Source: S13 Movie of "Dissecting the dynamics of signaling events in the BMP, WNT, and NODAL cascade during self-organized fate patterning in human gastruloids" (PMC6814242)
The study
The authors grow human embryonic stem cells (hESCs) as disc-shaped micropatterned colonies, treat them with BMP4 as an in vitro model of gastrulation, and follow signalling over time, with and without inhibitors.

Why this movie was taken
It is one of a set comparing WNT signalling when WNT secretion is blocked at different times. One 700 µm colony of ESI017 hESCs with GFP inserted at the endogenous β-catenin locus received 50 ng/ml BMP4, then 5 µM IWP2 (blocks secretion of WNT ligands) 15 h later. Grey level is GFP-β-catenin; the nonmembrane part is the readout of WNT signalling. Only nonmembrane regions are shown: membrane and background were masked to black. Spinning disk confocal, 20X, 5 z-slices. Caption: 2–47 h after BMP4. Methods: every 30 min from 3 h, which does not match the 105 frames, so the frame interval is unsure. No clock or scale bar is visible in the first and last frames.

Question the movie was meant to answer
When WNT secretion is blocked from 15 h, does nonmembrane β-catenin change over time, and where in the colony?

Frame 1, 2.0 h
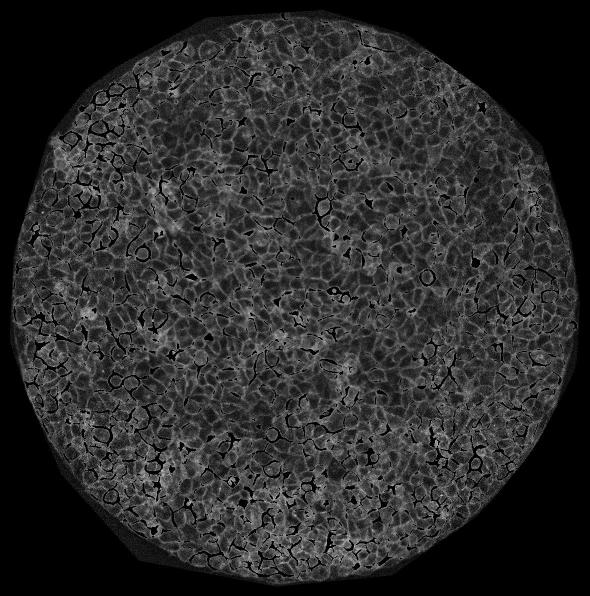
A disc of human pluripotent stem cells is an epithelium in which β-catenin does two jobs. At cell contacts it links E-cadherin to actin; in the cytoplasm a destruction complex phosphorylates it and sends it for degradation. WNT binding to Frizzled and LRP5/6 inhibits that complex, so β-catenin accumulates and enters the nucleus to drive TCF target genes. In these colonies BMP4 is known to induce WNT ligands, and WNT in turn induces NODAL, a cascade that helps specify primitive-streak-like mesendoderm. IWP2 inhibits Porcupine, so new WNT cannot be lipidated and secreted. Adding it at 15 h will ask whether β-catenin signalling needs continued WNT secretion after that time.

At 2 h, BMP4 has only begun to act and IWP2 is absent. The cells form a packed, continuous sheet, and most interiors hold little GFP-β-catenin, as expected if destruction is still active. The level is modestly higher in patches and toward parts of the margin, but no clear signalling ring exists; cell density or thickness could explain this unevenness. Faint outlines are junctional β-catenin that escaped the mask, so they should not be read as WNT signalling. Scattered rounded cells are probably dividing, though some may be dying.

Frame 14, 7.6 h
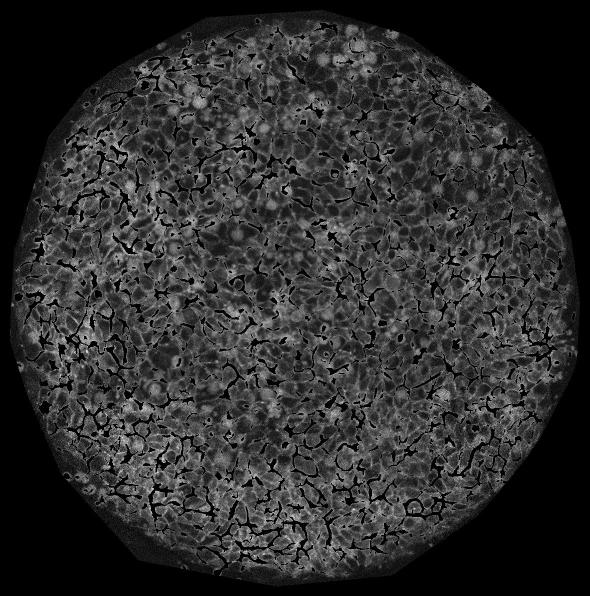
The colony is still in the early phase of its BMP4 response, with no organised WNT domain yet. Nonmembrane β-catenin has risen slightly and unevenly, mostly in patches on the side that was already brighter, while many cell interiors stay dark, so destruction probably still dominates. A first WNT response could contribute, but thicker tissue or residual junctional signal could explain so small a rise. IWP2 is still absent, so this is a pre-block baseline.

The epithelium is remodelling: cells change shape and neighbours, and the mask now removes thicker, more connected stretches of junction. That may mean stronger or more clustered junctional β-catenin, though cell overlap could do the same.

From about 6 h, smooth, round, blurred bodies collect over the sheet, mainly across one half. Unlike the outlined round cells seen earlier, they show no contacts with neighbours, so they are probably extruded or dying cells lying above the epithelium. Their brightness should not be counted as WNT signalling.

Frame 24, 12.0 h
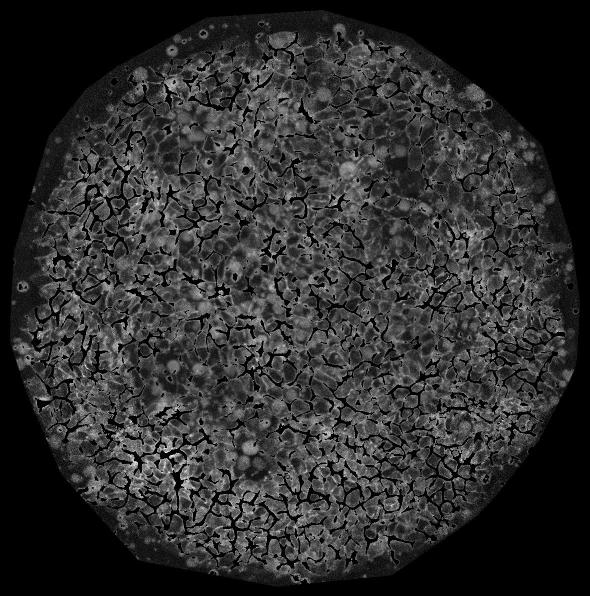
The colony is compacting and strengthening its cell contacts, but it still shows no organised WNT domain. Along much of the margin the sheet has drawn inward, leaving a widening, nearly cell-free rim. Actomyosin tension carried through E-cadherin-catenin junctions could produce this retraction, though loss of edge cells may contribute.

Masked junctions now join into longer networks that enclose many cells, especially in the outer half of the colony. This strengthens the case for more junctional β-catenin there, although crowding could do the same.

Nonmembrane β-catenin changes little overall: many interiors stay dim, and brighter patches shift without forming a ring. One cluster near the margin brightens only at the end, beside heavily masked junctions, so it could be residual junctional signal or the start of a local rise. Smooth round bodies persist over the sheet and now also lie in the emptied rim, supporting their reading as shed cells. IWP2 is still absent, so none of this reflects the block.

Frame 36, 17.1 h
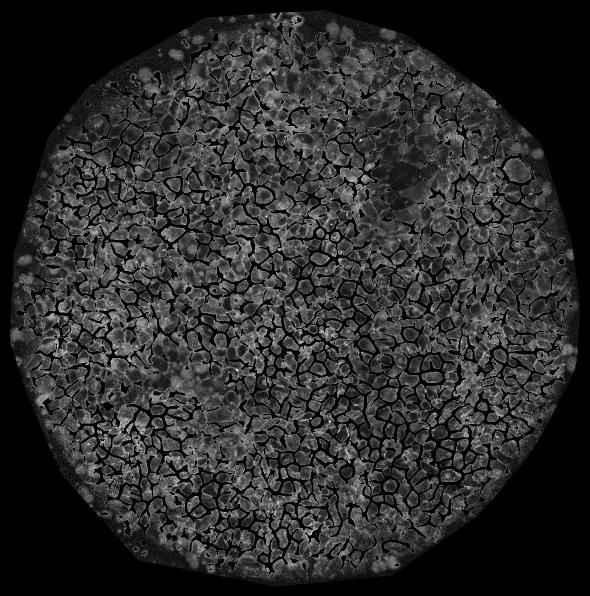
The colony is settling into a more regular epithelium, with β-catenin still mainly a junction protein. Masked contacts, broken at 12 h, now close around single cells across the centre as well as the outer half, so junctional β-catenin has probably become stronger or more continuous; flatter, less overlapping cells could also make the mask more complete. This began before 15 h, so IWP2 did not start it.

Nonmembrane β-catenin evens out at a modest level, without a ring. The bright cluster near the margin fades by about 14.5 h, before the block, so it was not the start of a lasting WNT domain. Roughly two hours into IWP2 there is no abrupt fall, but β-catenin already stabilised by secreted WNT could persist, and there was little signal to lose.

Cells with faint, thin contacts occupy a persistent dim patch, probably thinner tissue. Fewer shed bodies lie over the sheet, and parts of the emptied rim are being reoccupied, so the earlier retraction is partly reversing.

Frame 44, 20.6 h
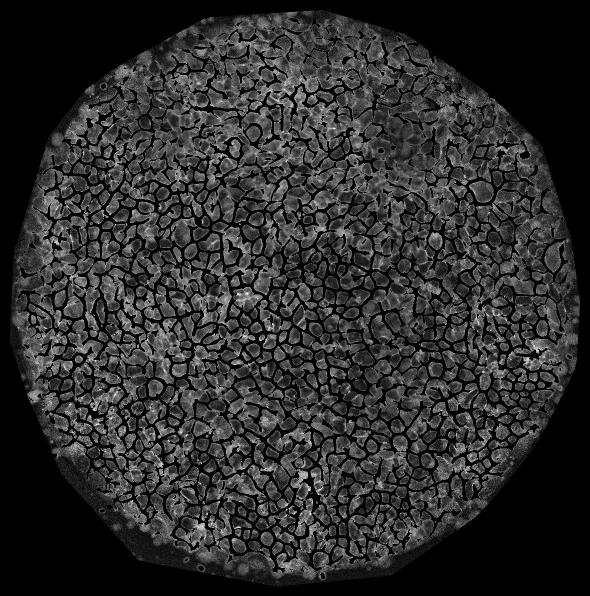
The epithelium is becoming a more complete, evenly joined sheet. Masked contacts stay patchy until about 19.3 h, then by 20.2 h close around most cells, including those in the outer zones. Stronger junctional β-catenin and less cell overlap could both contribute, but so abrupt a gain may partly reflect focus. The dim, thin patch shrinks as better-connected cells fill it, and a smaller patch covered by shed bodies closes by about 18.4 h. Much of the margin now reaches outward, though one stretch of rim remains empty.

Several short-lived foci appear where junctions converge in a star with bright signal around it. These are probably neighbours contracting around a cell being extruded, so their brightness is likely junctional rather than a WNT response.

More than five hours into IWP2, nonmembrane β-catenin stays modest, slightly lower in part of the interior, with neither a clear fall nor a ring. Ongoing secretion therefore does not seem necessary for this low level, which may be mostly basal.

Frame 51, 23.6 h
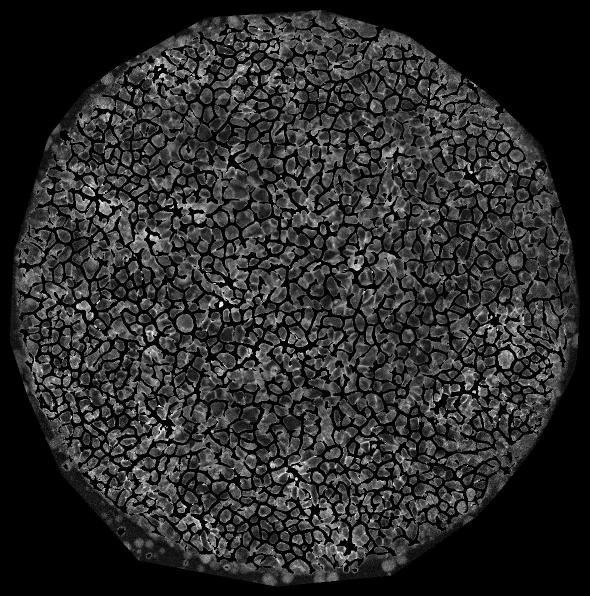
The colony is completing its epithelium and turning over cells within it, with no sign of a WNT domain forming. Cells with well-defined contacts have filled the thin, dim patch, which fades from about 21.5 h and no longer stands out by 22.8 h.

Star-shaped contractile foci become more frequent and scattered, appearing near the margin and in the interior. In several, heavily masked junctions converge beside bright cells; most focal brightness fades or changes shape within about an hour while new foci arise elsewhere. Repeated, local cell extrusion in a crowding sheet fits this best, although no cell is clearly seen leaving, and rosette-like contraction or rounding for division could explain some foci. Such brief, scattered signal is unlike a spreading WNT response.

More than eight hours into IWP2, ordinary cell interiors stay at the same modest level. The slightly dimmer interior region noted at 20.6 h does not deepen, so it was probably not the start of a block-induced decline. One stretch of rim remains empty apart from shed bodies.

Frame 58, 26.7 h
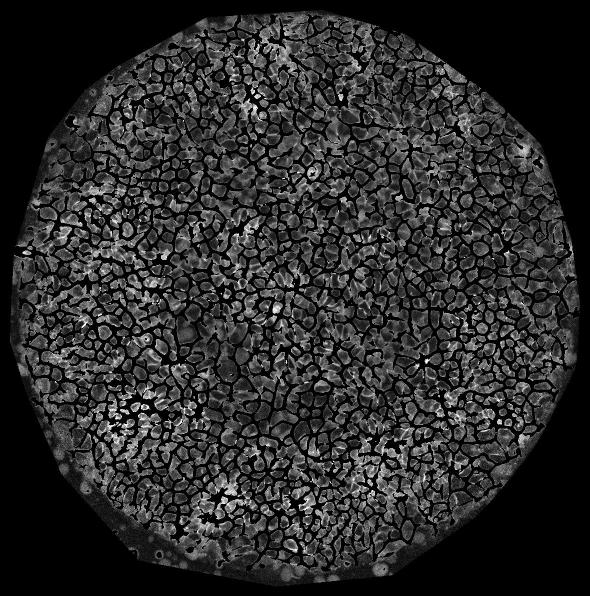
Contraction in the outer colony now involves groups of cells rather than single sites. In one outer cluster, cells already look small and bright by 25.8 h. By 26.2 h their thickened, masked junctions converge, and at 26.7 h many tiny cell profiles remain between them, while cells just inward look larger and dimmer. Shared apical constriction, pulling on softer neighbours, would explain this pairing, though local crowding or multilayering could too. Unlike the brief foci before, this cluster lasts, and another on the opposite side stays bright for about two hours before weakening.

Nonmembrane β-catenin is therefore patchier. Interiors about 80–120 µm from the edge are roughly 10% brighter than at 23.6 h, but not as a continuous ring, and equally packed cells have barely brightened, so crowding or residual junctional signal is enough to explain it; an early WNT response is not excluded. More than eleven hours into IWP2, cells in an interior zone are 10–15% dimmer than at 20 h. The companion colony without IWP2 dims there at the same stage, so this is not evidence of the block.

The margin draws inward again along one side, exposing rim with shed bodies, so its reoccupation was not stable.

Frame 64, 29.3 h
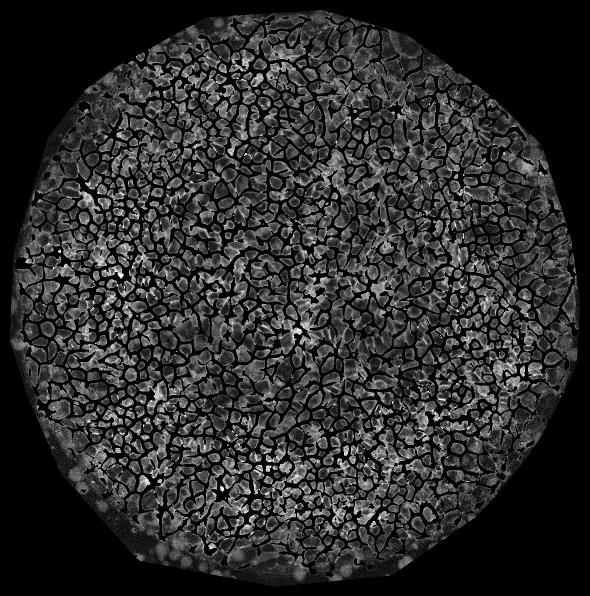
The tight contractile group in the outer colony is relaxing: its tiny profiles and converging junctions loosen by about 28.4 h, leaving ordinary packed cells. The grouped contraction was therefore temporary, though longer-lived than single foci. Foci still turn over elsewhere: one with radiating bright neighbours appears near the margin at 28.8 h and is gone by 29.3 h, when another stands out near the centre. Local extrusion or transient apical constriction remains likely. Larger, dim cells in the interior blend into the sheet by the end.

Cells along parts of the margin now look larger and dimmer than the small, crowded cells just inward. In other BMP4-treated colonies, edge cells become extraembryonic-like and spread (PMC9106331), so this may be early differentiation, or simply spreading into free space.

More than fourteen hours into IWP2, nonmembrane β-catenin is now rising in the crowded outer zone: cell interiors about 80–160 µm from the edge are roughly 20% brighter than at 23.6 h, while cells nearer the centre have not changed. The rise is strongest in one half and does not yet close into a ring. Packing has increased there too, so density may contribute, but a WNT response starting or persisting after the block has become a real possibility.

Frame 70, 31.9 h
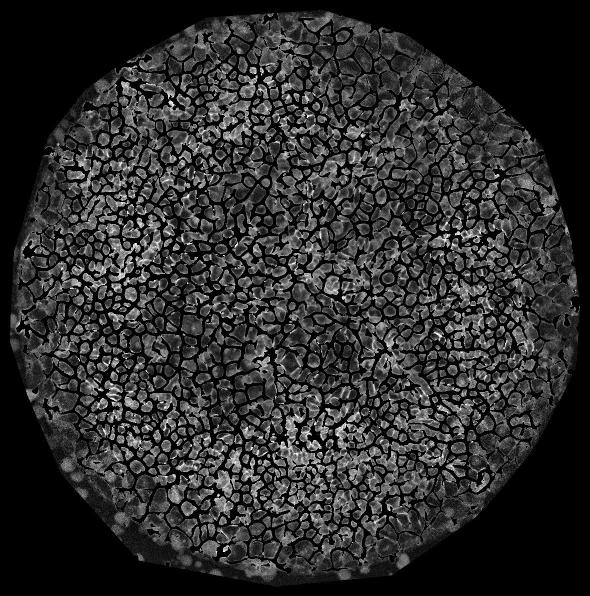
The colony is sorting into three zones: large, dim, flattened cells at much of the margin, a crowded band just inside them, and looser cells in part of the interior. The band curves around most of the colony as a broken horseshoe. Its cell interiors, about 80–160 µm from the edge, now hold nearly a third more nonmembrane β-catenin than at 23.6 h, against little change nearer the centre, so this is the first organised pattern of the readout. The companion colony without IWP2 forms a similar band at about this stage. Crowding explains part of the rise, but cells of equal packing have also become about 10% brighter than at 21–25 h, so WNT signalling that continues more than sixteen hours into IWP2 is plausible. Residual junctional signal or thicker tissue could still contribute.

From about 30.6 h, a group of interior cells looks larger and dimmer, and stays so. A small contractile focus appears among them by about 31.4 h, so local stretching may contribute; delayed loss of β-catenin after the block is possible, but so patchy a dimming argues against a colony-wide effect. The earlier central focus is gone by 30.1 h, consistent with brief contraction or extrusion.

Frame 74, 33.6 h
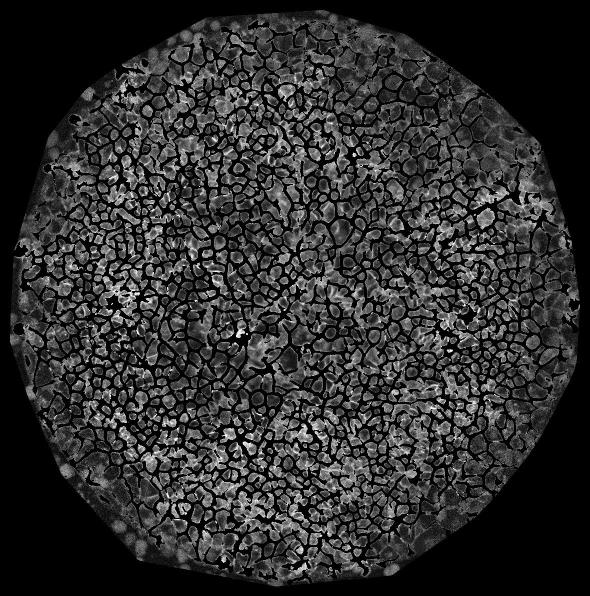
The bright zone is widening inward while contraction keeps reshaping cells within it. Cells about 160–200 µm from the edge, dim until about 30 h, now brighten toward the level of the crowded band, and those at 200–250 µm have begun to rise. The nonmembrane β-catenin front is therefore advancing toward the centre more than eighteen hours into IWP2. The extra contrast at 32.7 h is not part of this: the whole colony brightens for one frame and falls back, probably through focus or acquisition. Cells are also packing more tightly as the front passes, so crowding may carry part of the increase.

The interior focus seen at 31.9 h is gone by 32.3 h, yet the large, dim cells around it remain, so that focus alone did not stretch them. At 33.6 h a tiny, very bright profile appears among them beside heavily masked, converging junctions, probably a cell being extruded or dying. A group in the outer band stays bright to 33.2 h, then shrinks around a masked knot, consistent with sustained local contraction.

Near the opposite margin, bright cells gather by 33.2 h, and by 33.6 h junctions line up as one long masked cable. This could be a shared actomyosin cable under tension, or a fold; its bright neighbours are therefore weak evidence for WNT signalling.

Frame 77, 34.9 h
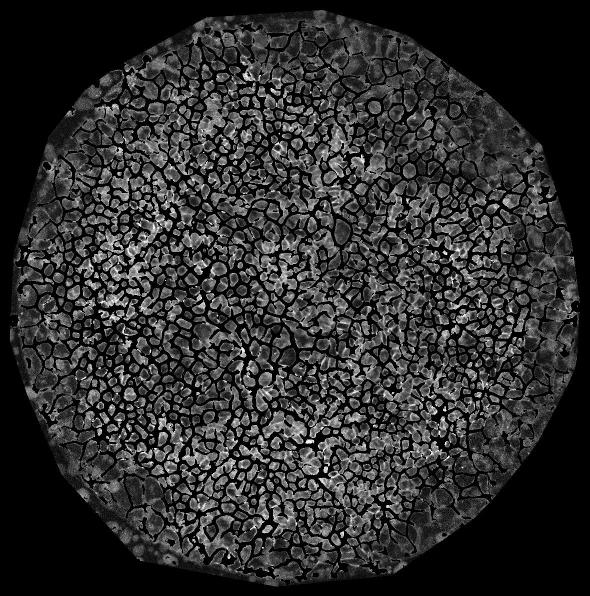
The rise in nonmembrane β-catenin keeps moving inward, while the crowded epithelium releases tension at some sites and tightens at others. Interior cells 200–250 µm from the edge are about 30% brighter than at 29.3 h, and the band behind them holds its level, so the two contrast less. Interior cells look more tightly packed by 34.9 h, and the large, dim group shrinks, which weakens delayed β-catenin loss as its cause. Nearly twenty hours into IWP2, tighter packing accompanies the front but does not account for all of it, since equally packed cells are also brighter than at 21–25 h. WNT signalling that persists or propagates without new secretion is a reasonable guess.

The cable near the margin shortens by 34.0 h into a masked knot ringed by bright cells, then loosens, and by 34.9 h ordinary packed cells occupy the site. That favours a contractile cable over a lasting fold, and shows that its bright neighbours were not a stable WNT domain. The tiny bright interior profile is gone by 34.0 h, as expected for an extruded or dying cell, while other foci come and go in the outer band.

Large, dim cells now form a broader margin, especially where flattened cells become conspicuous from 34.5 h. A few round, thickly outlined cells among them are probably entering division.

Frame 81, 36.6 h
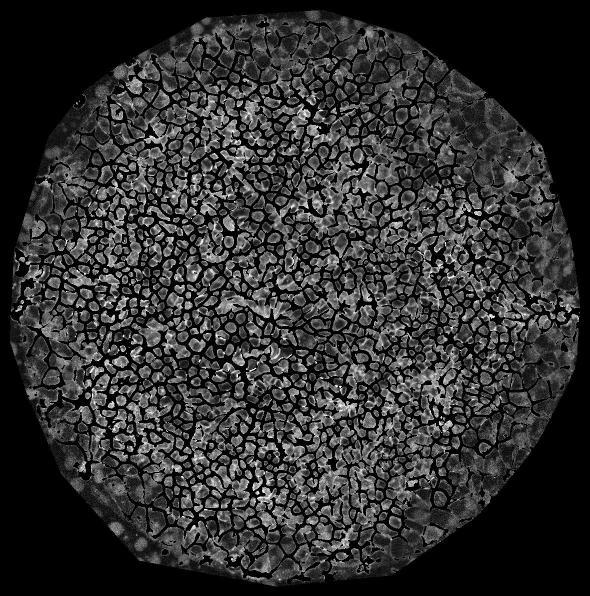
The inward rise of nonmembrane β-catenin is reaching the centre, and the colony is becoming two zones rather than three: a tightly packed, bright interior and a broad rim of large, flat, dim cells. Cells within 100 µm of the centre started to brighten clearly only at about 35 h, after those farther out, and now nearly match the former band. Across the colony the front has taken about six to seven hours to cross from the crowded band to the centre, roughly 20–25 µm per hour. This is an inward-moving increase more than twenty-one hours into IWP2. The larger interior cells have mostly given way to small, well-outlined ones, so packing rises along with it and cannot be fully separated. Low signal in the rim may partly reflect thinner cells; whether they have differentiated cannot be told from this marker.

Contraction continues on both sides of the boundary with the rim. Opposite the former bright patch, a cluster brightens by 35.8 h where crowded cells meet the rim; by 36.6 h, masked junctions and bright cells reach the colony edge, probably a pulling or folding site. A blurred bright body lies over the flat rim by 36.2 h, probably a shed cell. Interior foci come and go, and at 36.6 h stretched cells fan out from one near the centre.

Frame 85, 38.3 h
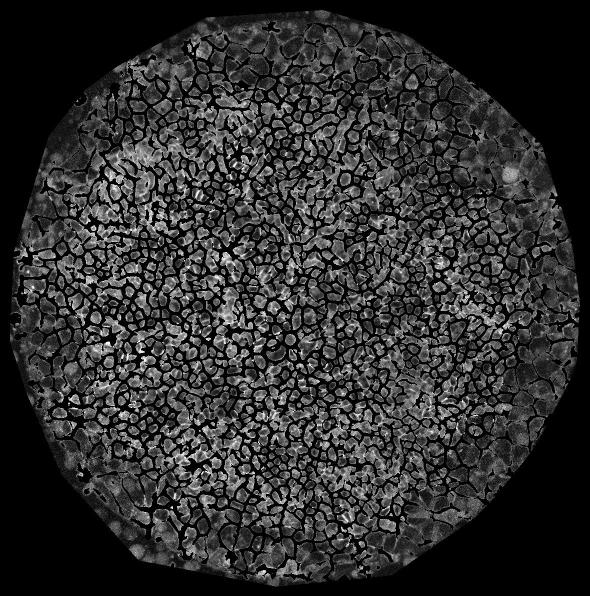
The packed epithelium is now almost uniformly high in nonmembrane β-catenin, and its flat, dim rim persists while contractile sites turn over. The pulling or folding site reaching the edge loses its masked, bright track by 37.0 h, and large flat cells hold that margin by 38.3 h. That favours transient contraction over a lasting fold. A bright group now lies just inside the rim there, though it may be a new site. The stretched fan of cells near the centre is also gone by 37.0 h.

The blurred bright body in the rim, there since 36.2 h, becomes a smooth sphere by 37.5 h and stays at the same spot to 38.3 h. It shows no contacts with its neighbours and rests over flat cells, so it is probably a shed or dying cell; whether it left the sheet at this site cannot be seen.

More than twenty-three hours into IWP2, the centre has nearly caught up with the former outer band, so the inward rise is close to complete. Brighter patches on one side keep shifting, including one near the rim at 38.3 h; these short-lived differences fit crowding or residual junctional signal, and are distinct from the slower colony-wide rise.

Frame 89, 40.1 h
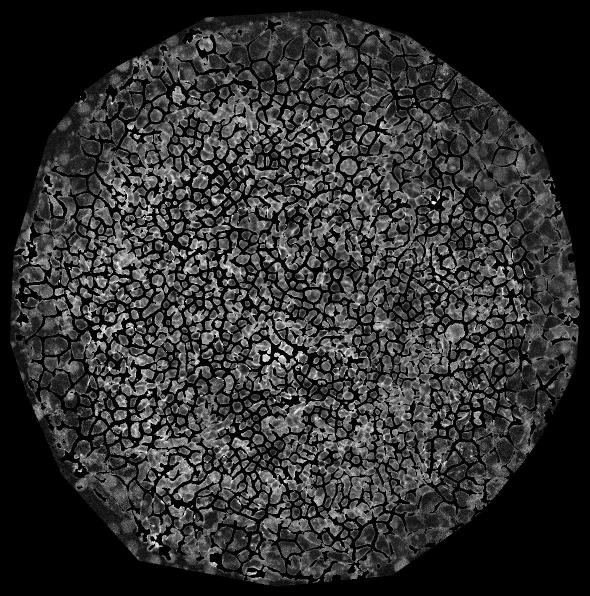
The inward rise has filled the packed epithelium: nonmembrane β-catenin at the centre now equals that in the outer band, about 40% above the 23.6 h level, while cells are lost or rearranged locally. Near the centre, a rounded, thickly outlined cell with a crescent-shaped interior at 38.3 h is still there at 38.8 h. By 39.2 h a larger bright profile occupies that spot, and by 40.1 h small bright cells crowd around thick, masked junctions there. A dying or extruding cell drawing in its neighbours is likely, though a division followed by local crowding could look similar. Such tightly confined brightness is probably junctional, unlike the broad rise around it. Another tiny bright focus near the flat rim at 40.1 h also fits extrusion.

The round body in that rim stays bright to 39.6 h and is missing at 40.1 h, as if a loose cell has moved or sunk out of focus.

The bright patch near the rim levels out, supporting its reading as transient. About twenty-five hours into IWP2, the flat rim remains dimmer than the packed interior. In the companion colony without IWP2, packed cells 120–160 µm from the edge are at this stage much further above their own early level, so the block has probably weakened the response without stopping it.

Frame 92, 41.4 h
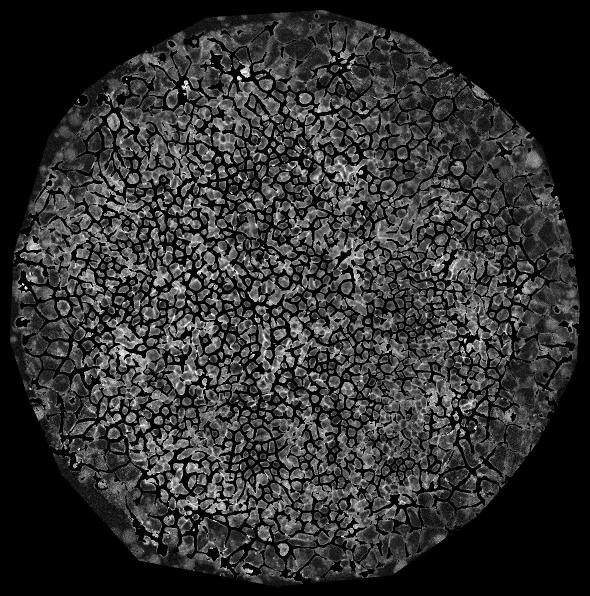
Contraction and cell turnover now concentrate where the packed epithelium meets its flat rim, while the central site relaxes. The small bright cells crowded near the centre at 40.1 h loosen from 40.5 h, only a small bright profile is left by 40.9 h, and ordinary packed cells hold that spot by 41.4 h, so this brightness was local and temporary rather than part of the sustained rise. The tiny focus near the rim is also gone by 40.5 h, consistent with a completed extrusion. A smooth body shows again in the rim at 40.5 h, beside a newly rounded cell, and lies nearer the edge by 41.4 h; it may be the earlier shed cell drifting.

Along the boundary, one group brightens around thick, masked junctions at 40.5 h and loosens by 41.4 h. Others appear on a second side at 40.9 h, and by 41.4 h three star-shaped foci with small bright profiles stand along a third stretch, with rim cells drawn out toward them. Tension between crowded and flattened cells probably favours extrusion there, though apical constriction without cell loss remains possible.

More than twenty-six hours into IWP2, nonmembrane β-catenin in packed cells holds at the level it reached by 40 h. With the centre already as bright as the outer band, there is no dim territory left for the rise to enter.

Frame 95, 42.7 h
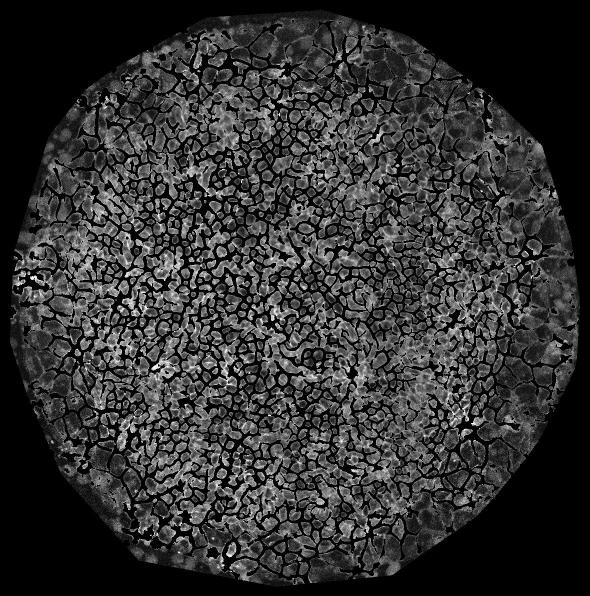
Tension along the boundary between packed and flat cells is moving from site to site. Of the three star-shaped foci, two lose their bright profiles by 42.2 h. Around the third, rim cells stretch into a fan at 41.8 h; by 42.7 h their junctions still converge, but its bright centre has faded. Extrusion followed by slow relaxation fits this, though constriction without cell loss would look similar.

On one flank, a wedge-shaped bright profile appears among rim cells at 41.8 h, and by 42.7 h the site is a thick masked knot with bright fragments, so contraction there is probably building. A similar profile on the opposite flank shrinks by 42.2 h and is gone by 42.7 h, leaving junctions converging on the spot. An interior focus that flares at 42.2 h also subsides by 42.7 h, faster than I would expect of a lasting WNT response.

More than twenty-seven hours into IWP2, nonmembrane β-catenin stays raised and even across packed cells, and the flat rim stays dimmer. A plateau this long after the block suggests that ligands secreted before 15 h, or signalling that no longer needs them, may sustain it; incomplete block by IWP2 is another possibility.

